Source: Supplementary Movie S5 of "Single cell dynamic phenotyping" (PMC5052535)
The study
The authors develop a workflow for imaging live cancer cells, tracking them one by one with software and filtering out unreliable tracks. They apply it to several assays, including where the androgen receptor (AR) sits inside cells exposed to a ligand.

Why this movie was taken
It is one of the tracking movies from the AR assay, used for checking cells by eye. The cells are K22, a clonal PC3 (human prostate cancer) line stably expressing GFP-tagged AR, given the AR agonist R1881. Gray shows GFP-AR fluorescence, brighter where there is more. Pink dots are nuclear positions computed by the Harmony software from a separate nuclear stain (DRAQ5), which is not shown. The first frame is not an image of cells: it is a black card with each cell's ID number. The assay was imaged every 1 min for 30 min with a 20x objective. No clock or scale bar is printed, and the exact time of each frame relative to ligand addition is unsure.

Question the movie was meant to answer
Does the distribution of GFP-AR within individual cells change over time after ligand is added, and do cells differ from one another?

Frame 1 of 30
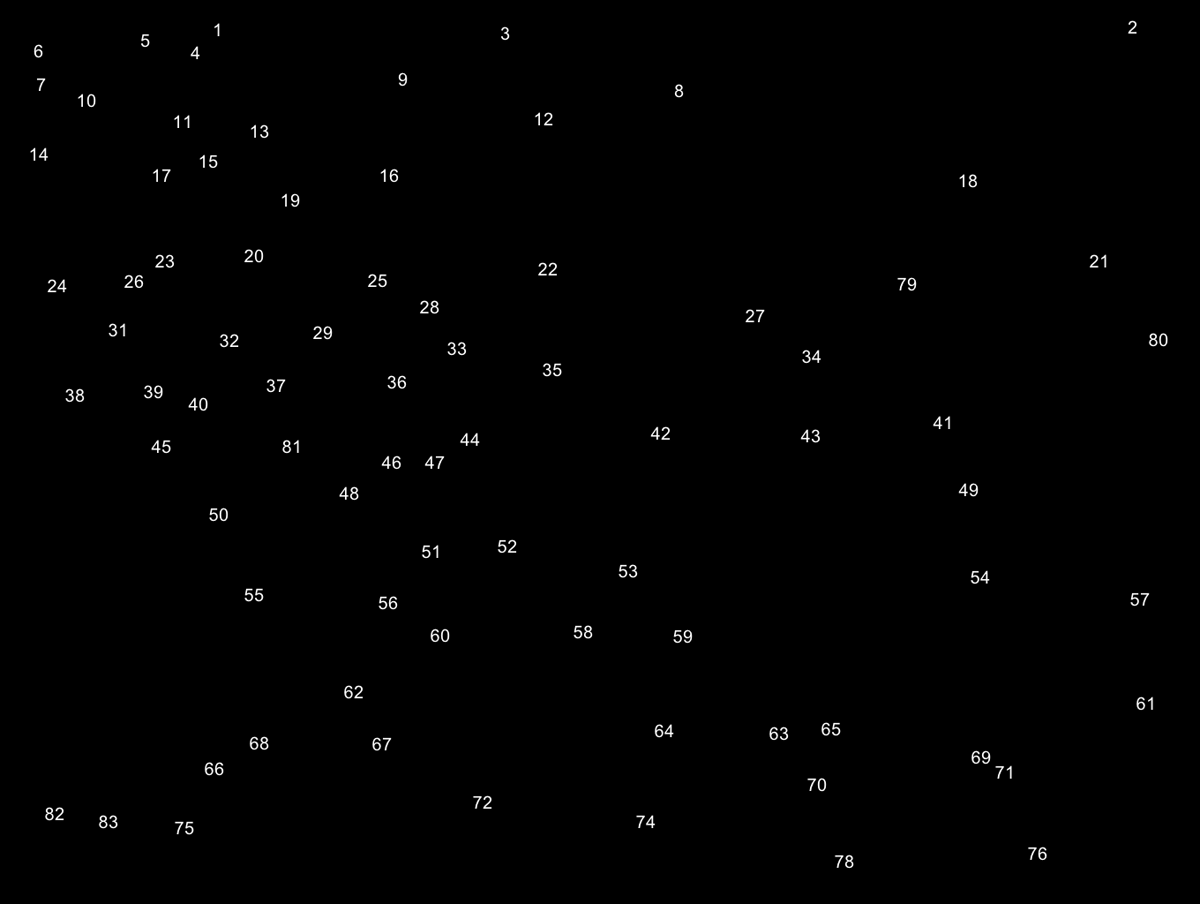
These prostate cancer cells carry an androgen switch that works by relocation: the androgen receptor (AR), a transcription factor, waits for hormone and then acts on DNA. The K22 cells are a PC3 clone stably expressing GFP-AR, so fluorescence reports where the receptor sits. In other work, unliganded AR is held largely in the cytoplasm by chaperones such as Hsp90. An agonist such as R1881 binds the receptor's ligand-binding domain, changes its shape and exposes its nuclear localization signal. Importins then carry it through nuclear pores, typically over minutes to tens of minutes, and it binds androgen response elements in chromatin. The expected readout is therefore GFP-AR leaving the cytoplasm and building up in the nucleus, with little change in total amount over so short a time. Cells may differ in starting distribution, receptor level or import rate, even within a clone, which is why each is followed separately.

The receptor's present state cannot be read, because this card holds only ID numbers. It shows roughly 80 tracked cells, denser on one side of the field and sparser on the other, probably reflecting uneven plating and growth. Whether AR is still cytoplasmic must wait for the first fluorescence image.

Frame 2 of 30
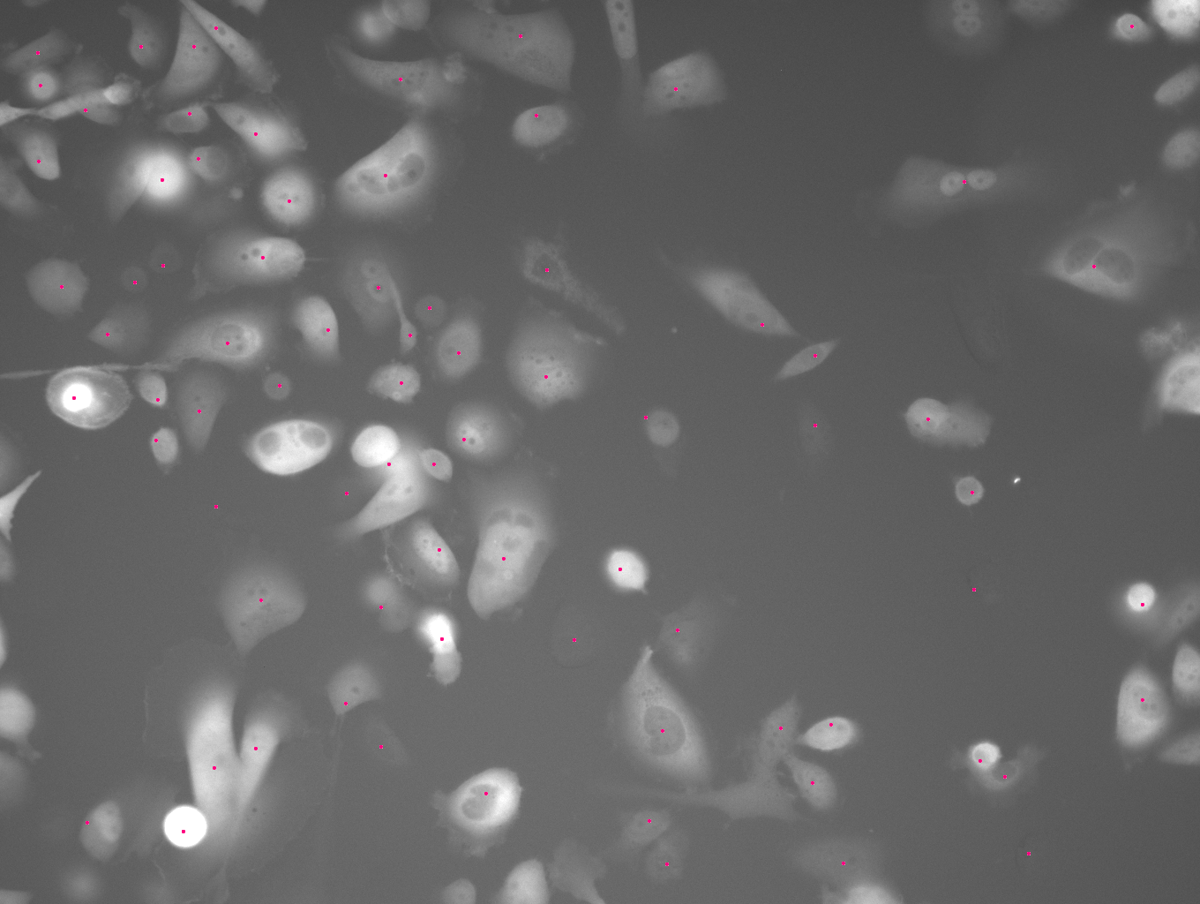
The receptor does not start from one common cytoplasmic state: in this first fluorescence image its distribution already differs from cell to cell. In several spread cells the nucleus is a dark oval in brighter cytoplasm, so GFP-AR is still mostly outside it (cells 64 and 72, binucleate cell 21, and the binucleate cell near ID 81). Many others glow almost evenly, and a few, such as 51 and the paired nuclei of 18, already have nuclei brighter than their cytoplasm. Dark spots inside some nuclei are probably nucleoli, from which the receptor is largely excluded.

Because timing relative to R1881 is unsure, the nuclear-rich cells may be early importers or may have had nuclear AR beforehand. Receptor level also varies widely: some nuclear dots sit where almost no GFP is visible, while a few rounded cells are saturated, probably partly because they are thick, which hides their nucleus-to-cytoplasm ratio. Import itself can only be judged from later frames.

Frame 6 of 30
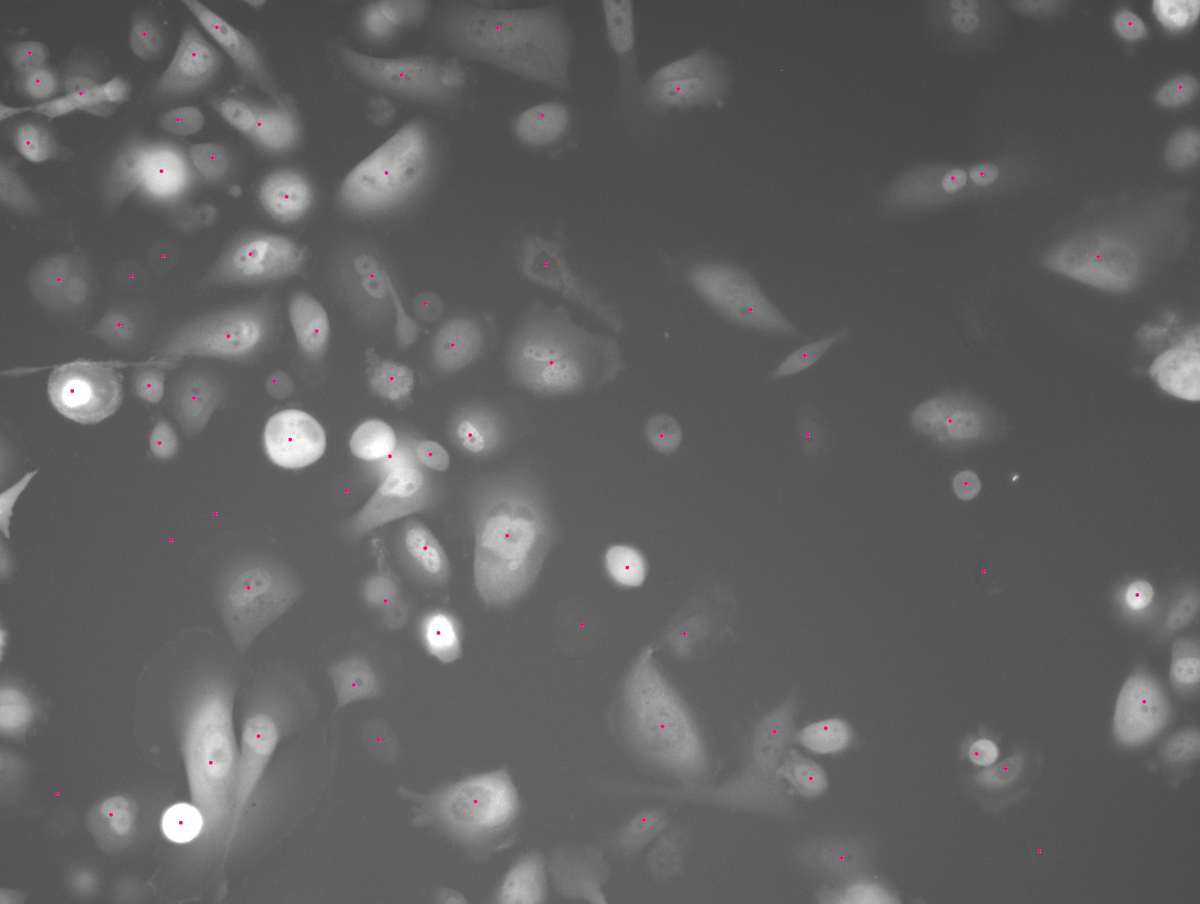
The cells are importing AR into their nuclei, as expected if R1881 has bound the receptor and exposed its nuclear localization signal. Over about four minutes the dark nucleus of cell 64 fills to roughly cytoplasmic brightness, and so do the dark nuclei of the large bright cell 16. Cell 72 and binucleate cell 21 are filling too, but their nuclei still look darker than the dense cytoplasm beside them. Several cells that began nearly even now show distinct bright nuclei, including the narrower of the paired elongated cells and cell 52 with its multilobed nucleus. Dark nucleoli stand out as the nucleoplasm brightens around them, so AR is entering the nucleoplasm but remains largely excluded from nucleoli.

The shift is gradual, and cells sit at different stages, probably because starting distribution and import rate both vary. This favours early import for some cells that were already nuclear-rich. The binucleate cell near ID 81 also rounds up, so cytoplasm above and below its nuclei may add to their apparent filling; cell 64 keeps its shape, so rounding cannot explain its change.

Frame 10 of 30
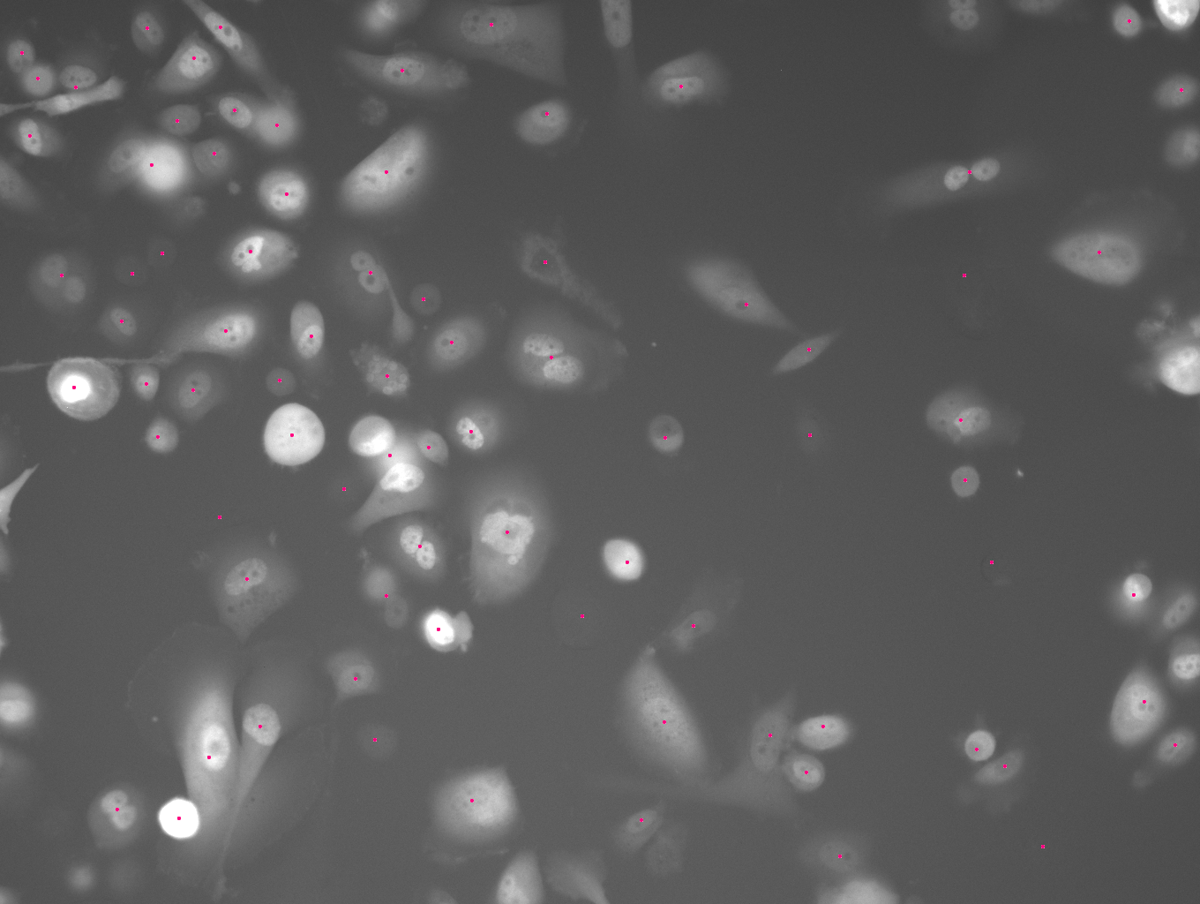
AR import continues and now carries many nuclei past cytoplasmic brightness, so the receptor is being concentrated in the nucleus, not just evening out. Retention of agonist-bound AR on chromatin probably helps hold it there, though discrete binding sites are not resolved.

The wider of the two paired elongated cells, with only a faint nuclear outline at frame 6, now has a bright oval nucleus around its nucleolus, following its narrower neighbour. Both nuclei of the large binucleate cell near the centre (35) stand out further from the cytoplasm, and the multilobed nucleus of cell 52 sharpens. The elongated pair keeps its shape, so rounding cannot explain that gain. In the round bright cell beside ID 46, the signal separates into a bright part and a dimmer cap, which probably reflects an off-centre nucleus filling next to depleted cytoplasm. Cytoplasmic signal remains, so import is incomplete.

Cells still differ: the large tapered cell 64 has only a slight nuclear excess, cell 27 is still almost even, and the dim spread cell 22 retains a nucleus darker than its surroundings. Lower ligand response or slower transport could explain this. One very bright cell pushes out a bleb, probably reflecting stress or cortical contraction independent of AR.

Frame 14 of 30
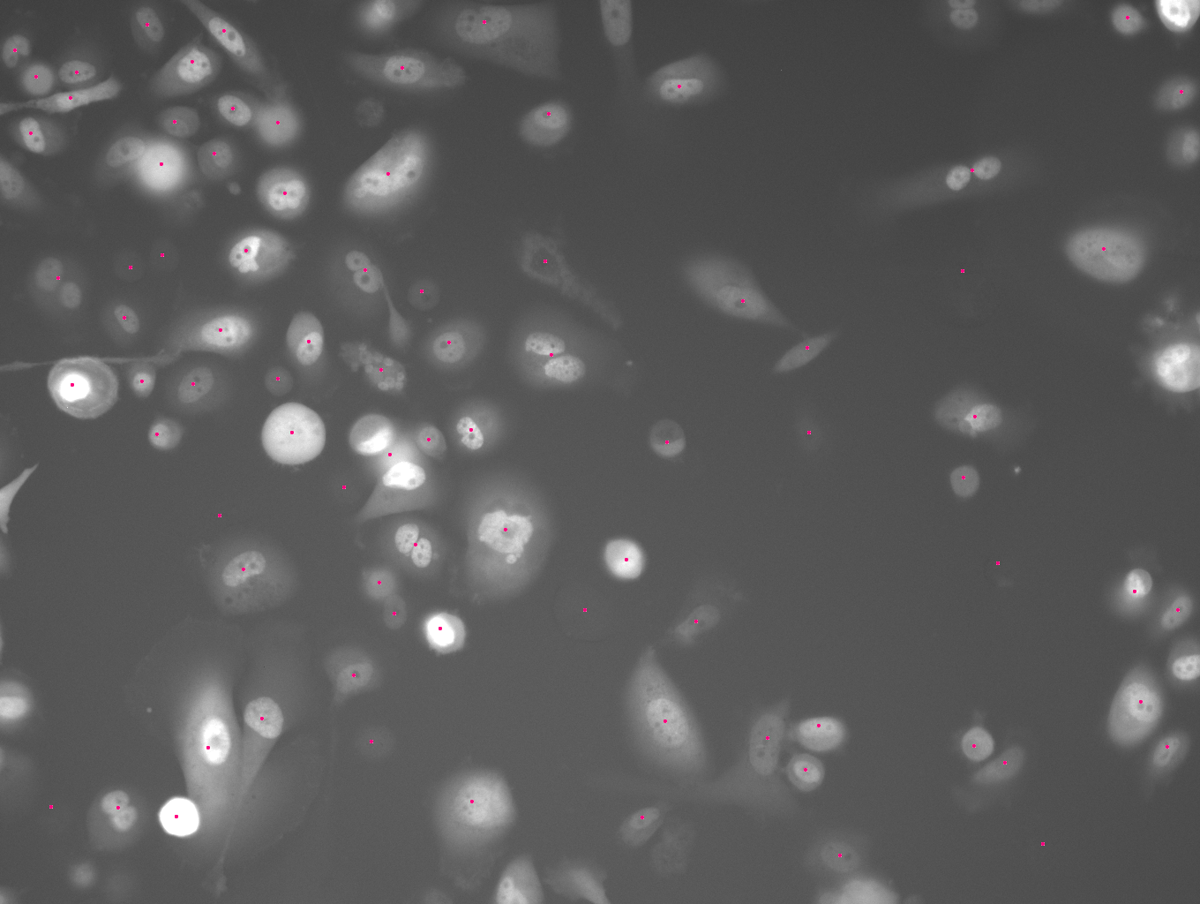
AR import continues at nearly the pace of the previous four minutes, and early responders are still gaining rather than settling. Across about 30 nuclei followed, the typical nuclear-to-cytoplasmic ratio rises by close to a fifth. The multilobed nucleus, the wider elongated cell's nucleus and even the nuclear-rich pair of binucleate cell 18 all strengthen against their cytoplasm. Slower cells catch up: the large bright oval cell in the crowded region (16), nearly even at frame 10, now shows bright nucleoplasm with dark nucleoli, and the large tapered cell 64 and cell 27 now both have a distinct bright nucleus. Cells 64 and 16 began with dark nuclei, so their lag was partly one of starting distribution.

The dim spread cell's nucleus is still darker than its surroundings, so its difference persists for another four minutes.

The very bright cell's bleb changes shape and retracts, consistent with a contractile cortex. The cell stays bright, arguing against major membrane rupture. A granular cell extends knobbly protrusions. Binucleate cell 21 draws in its pointed corner and becomes oval just as its nuclei pass cytoplasmic brightness, so its distribution needs cautious reading.

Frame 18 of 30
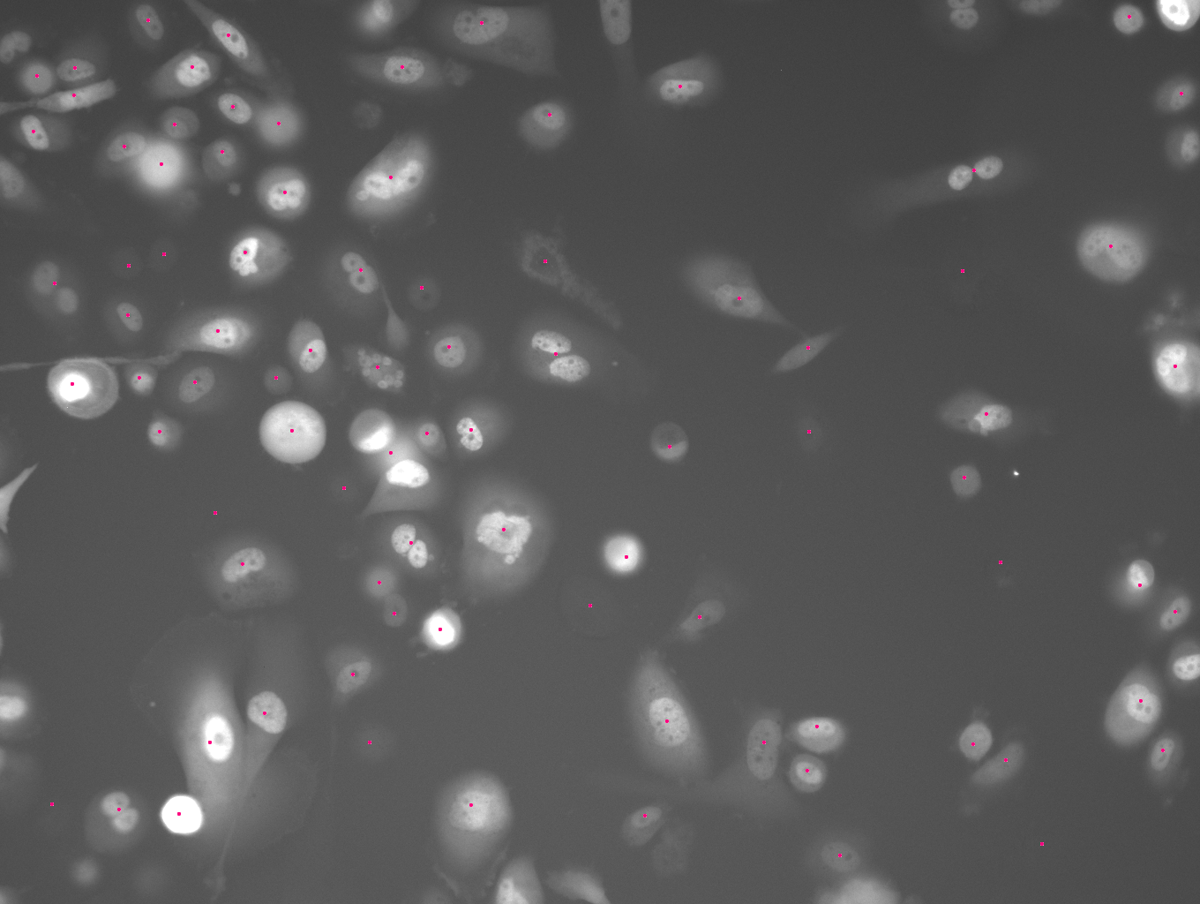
Late-responding cells keep catching up while early responders also continue to accumulate nuclear AR, so no balance has been reached. The late responses suggest that many laggards differed in the rate of AR import, or in their starting distribution, rather than in whether they could respond. The nucleus of the large tapered cell 64, already distinct at frame 14, rises further above its cytoplasm, with dark nucleoli inside. It keeps its shape, so receptor redistribution explains this better than rounding. The large oval cell in the sparse region (21) now shows two nuclei clearly separated from its cytoplasm, although its rounding changes the optical path.

The multilobed nucleus and the nuclei of binucleate cells 18 and 35 also brighten as their cytoplasm dims, which means net import still exceeds export in cells that responded early. The typical nuclear-to-cytoplasmic ratio again rises by nearly a fifth.

The dim spread cell still has a dark nucleus. Its weak, grainy signal may include little functional GFP-AR, so failed import is not the only explanation. The granular cell's knobs round up and regroup, consistent with continued blebbing, possibly from stress; its GFP pattern remains unreliable for judging AR transport.

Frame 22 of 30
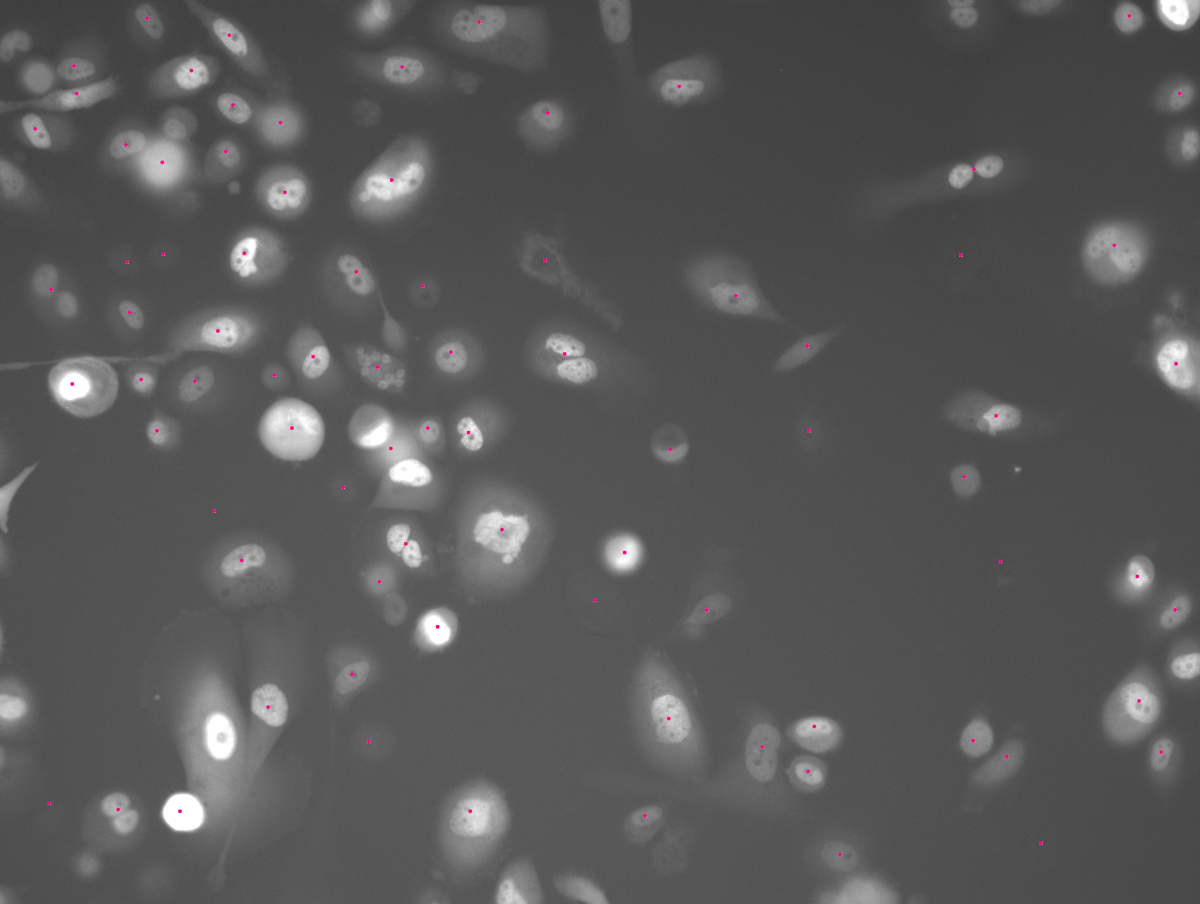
AR accumulation is slowing but has not stopped: the typical nuclear-to-cytoplasmic ratio rises by about an eighth over these four minutes, less than in each earlier interval. The multilobed nucleus, the paired elongated cells and the binucleate cells still gain, while a few cells, such as cell 8, hold steady. Slowing fits a shrinking cytoplasmic supply and growing export from a fuller nucleus. In other work, agonist-bound nuclear AR still exchanges within seconds, though more slowly than unliganded AR (PMC9398446), so a large nuclear pool need not be a static one.

The large tapered cell's nucleus separates further from its cytoplasm, and so do the two nuclei of the large oval cell in the sparse region. The rounded binucleate cell near ID 81, nearly uniform since it rounded up, now shows two brighter regions near one edge. These are probably its nuclei, so even this late cell has imported receptor past cytoplasmic level. The dim spread cell still has a dark nucleus.

The compact, very bright cell below the multilobed cell changes shape, exposing dimmer cytoplasm beside its nucleus; cortical remodelling could explain this without new import. The brighter elongated cell loses its tracking dot but keeps its nuclear AR, so that is a tracking gap, not a lost response.

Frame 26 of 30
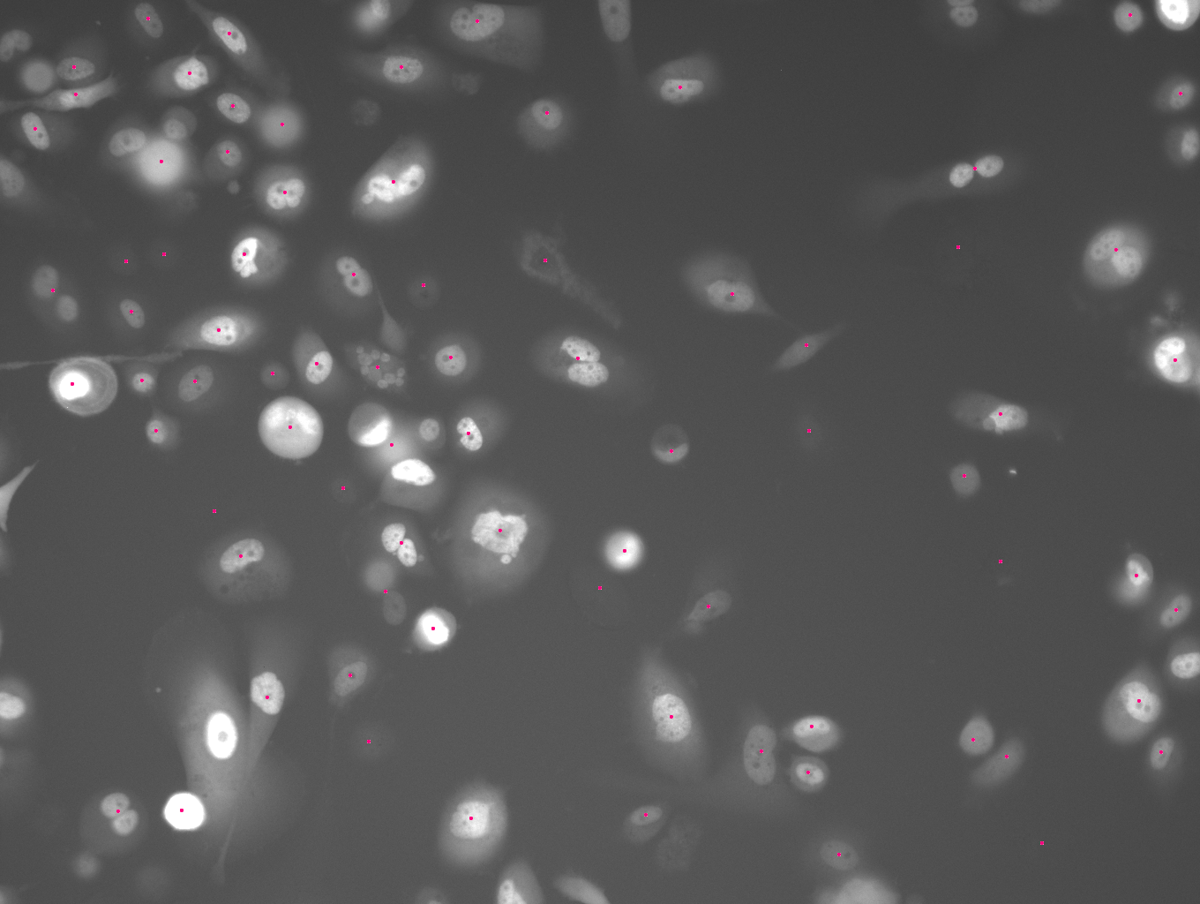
AR keeps accumulating in nuclei, now slowly: the typical nuclear-to-cytoplasmic ratio rises by a little under a tenth over four more minutes. The multilobed nucleus and the large tapered cell still gain, the wider elongated cell gains only slightly, and its narrower neighbour and cell 8 hold about steady. Cells are therefore approaching balance at different times. Residual cytoplasmic GFP-AR persists, so transfer is not complete. The two nuclei of the large oval cell in the sparse region and the bright regions of the rounded cell near ID 81 become a little clearer, which fits late import still running. The dim spread cell's nucleus stays dark.

Cell mechanics also change visibly. The nuclei of the central binucleate cell shift together, and the narrower elongated cell's nucleus moves along its cell, probably through cytoskeletal forces. A bright-nucleated cell in the central cluster draws in its pointed cytoplasmic corner, consistent with edge retraction; its nuclear AR stays high throughout.

One tracking position now falls between two dim neighbouring cells, probably merging them, so an abrupt change in that trace would not be AR transport.

